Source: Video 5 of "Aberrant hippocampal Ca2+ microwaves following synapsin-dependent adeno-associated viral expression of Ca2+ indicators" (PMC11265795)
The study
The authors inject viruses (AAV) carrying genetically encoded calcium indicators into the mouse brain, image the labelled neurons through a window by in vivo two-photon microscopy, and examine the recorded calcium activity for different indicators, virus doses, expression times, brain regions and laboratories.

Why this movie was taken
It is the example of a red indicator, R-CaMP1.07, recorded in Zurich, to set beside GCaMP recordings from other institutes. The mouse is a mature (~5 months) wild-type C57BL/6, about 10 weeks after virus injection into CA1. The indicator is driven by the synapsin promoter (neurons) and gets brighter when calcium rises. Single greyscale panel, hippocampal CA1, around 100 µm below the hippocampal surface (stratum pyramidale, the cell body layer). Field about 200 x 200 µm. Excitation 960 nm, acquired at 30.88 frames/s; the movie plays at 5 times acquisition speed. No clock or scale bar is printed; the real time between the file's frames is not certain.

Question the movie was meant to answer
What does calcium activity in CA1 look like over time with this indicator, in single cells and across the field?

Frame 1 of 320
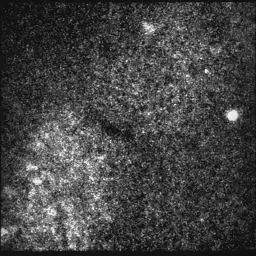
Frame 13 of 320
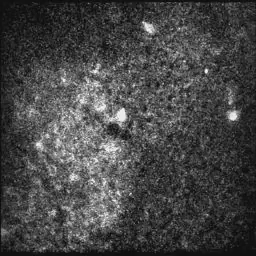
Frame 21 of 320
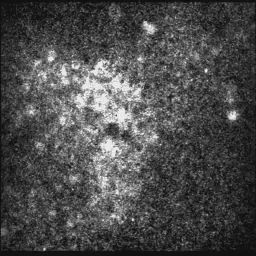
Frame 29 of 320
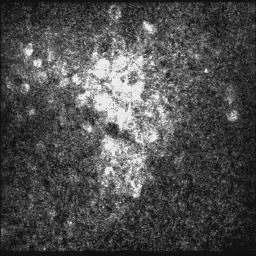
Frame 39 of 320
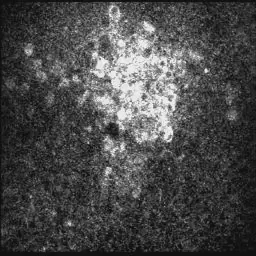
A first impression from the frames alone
Dense, slow calcium waves recruit neighbouring neurons in place of sparse CA1 firing. Seen: compact zones about 50-100 µm wide, in which most resolvable somata and the signal between them brighten. They move through the layer at about 1-4 µm per frame and recover behind (frames 1-48, 123-164, 192-237). Earlier cores return to near baseline, so static expression differences cannot explain this. Known: healthy CA1 is usually sparse, without ordered recruitment of neighbours. Inference: this is an abnormal network state. Synapsin-AAV indicator expression ten weeks after injection is a suspect because it can buffer calcium or stress cells, but this movie has no control. Surgery, the window, or seizure-like excitability unrelated to the indicator are alternatives.

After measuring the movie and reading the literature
Slow calcium waves creep through indicator-labelled hippocampus
In a mouse hippocampus given a calcium sensor by virus, a patch of strongly active cells creeps slowly through the tissue, which is the artefact the source paper was written to report; here the activity also appears to circle the field, a detail the paper does not mention and this small field of view cannot prove.

CA1 pyramidal cells normally fire sparsely, and neighbours do not light up in ordered sequence. In this movie they do. A compact active zone moves through the layer at 2-3 µm per frame and tissue behind it recovers; a centre site falls from dF/F 2.56 at frame 30 to 0.08 at frame 100. Of 3721 sampled sites, 3698 are visited. These are smoothed sites rather than segmented cells. Residual shift is at most 0.2 px and no frame repeats, so movement or editing does not explain it. The first reader's observation is confirmed.

The interpretation, an abnormal state with the viral indicator as suspect, is supported, but by the paper's controls and not by this movie. The authors call the events aberrant Ca2+ microwaves and show this recording as their R-CaMP example. They report 0/4 wild-type mice at 2 weeks and 4/4 at 4-6 weeks, fewer at half dose (3/7 against 4/5), 0/5 with Cre-dependent expression, and none in transgenic lines, dentate gyrus or neocortex. Uninjected window mice and LFP at the imaged site are missing, and the mechanism is untested. All five other movies contain active zones; none is a negative control.

What the text and figures I opened do not describe is the shape of the path. Here activity goes up the left side, along the top, down the right, along the bottom and back. The raw track turns 438 degrees with no jump over 40 µm, and 30% of the field is excited twice, 216 frames apart (median), at equal amplitude. But the zone touches the edge of the 200 µm field in 54 of 69 samples and a strict ring test fails in 0 of 435 cores passing. One returning wave and several separate waves cannot be told apart.

The better evidence for curling lies in two sister movies. In Videos 2 and 3 the zone never touches the edge and its heading turns smoothly by 238 and 277 degrees, in opposite directions. They may come from one epilepsy-model mouse, and neither shows full re-entry. Three of four segments in Video 1 are nearly straight, Video 4 barely moves, and Video 6 has merging waves. Circling is known for spreading depolarization and cortical spirals, not found for these microwaves.

Verdict: real, correctly interpreted, and already the paper's main result. Path curvature is a small lead, to be tested on long wide-field recordings.

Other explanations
1. Focus or tissue shift, about 1%: shift at most 0.2 px; vessel shadow and steady bright cells stay put. 2. Seizure, about 5%: the paper reports no rhythmicity, ictal evolution or postictal depression; no LFP here, so not excluded by this movie. 3. Spreading depolarization, about 5%: paper reports no concentric expansion or later depression; here the second pass is as large as the first (ratio 1.0), but low signal between passes cannot be told from sparse CA1 silence. 4. Surgery or window alone, about 5%: mice imaged with other expression routes had no waves, but uninjected mice were not tested. 5. For the circle, separate waves entering from different edges, about 45%. For: edge contact in 54/69 samples, strict ring test 0/435 cores, independent successive waves in Video 1. Against: 0 jumps in the raw track, one direction throughout, and smooth curling clear of the edge in Videos 2 and 3. 6. Normalisation: in Video 3 dF/F exaggerates dim borders; raw frames show a hook through the centre, not a ring, though the raw track still turns.

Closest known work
PMC11265795 (opened; source and nearest): same phenomenon and same movie. Left over after it: only path curvature and revisit interval. PMC10998915 (opened): viral GCaMP6s in dentate gyrus causes tonic-clonic seizures; same suspicion of the indicator, different event and region. PMC5784157 (opened): 4-AP hippocampus in vitro, slow moving source at 1-7 mm/s, always temporal to septal; far faster and drug-induced. PMC7393358 (opened): mouse cortical spreading depolarization; cites circling, spiral and reverberating waves elsewhere and saw no re-entry itself. PMC10039524 (abstract only): spiral waves in disinhibited cortical networks.

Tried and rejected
Ring test for angular order of peak time: rho 1.0 in this movie but also in Video 1, where separate waves were stitched together; rejected. With a gap limit: this movie 0/435 cores, Video 1 0/427, Video 2 153/1005, Video 3 158/979, Video 4 0/1334, Video 6 63/708; simulated multi-wave nulls pass about 1%, but neighbouring cores are not independent, so this is no significance test, and Video 6 contains merging waves. Total rotation angle alone does not discriminate: Video 1 gives -266 degrees across 5 jumps. dF/F tracks of Videos 2 and 3 had 3 and 5 jumps over 40 µm; replaced by raw-brightness tracks with none. Smaller R-CaMP waves: rejected, since the 200 µm field clips them and Video 4 is similar (77 µm). Refractory avoidance: not shown, since the second pass also missed centre tissue that had rested about as long. One script stopped with an error in a check before Video 6; rerun in a check.

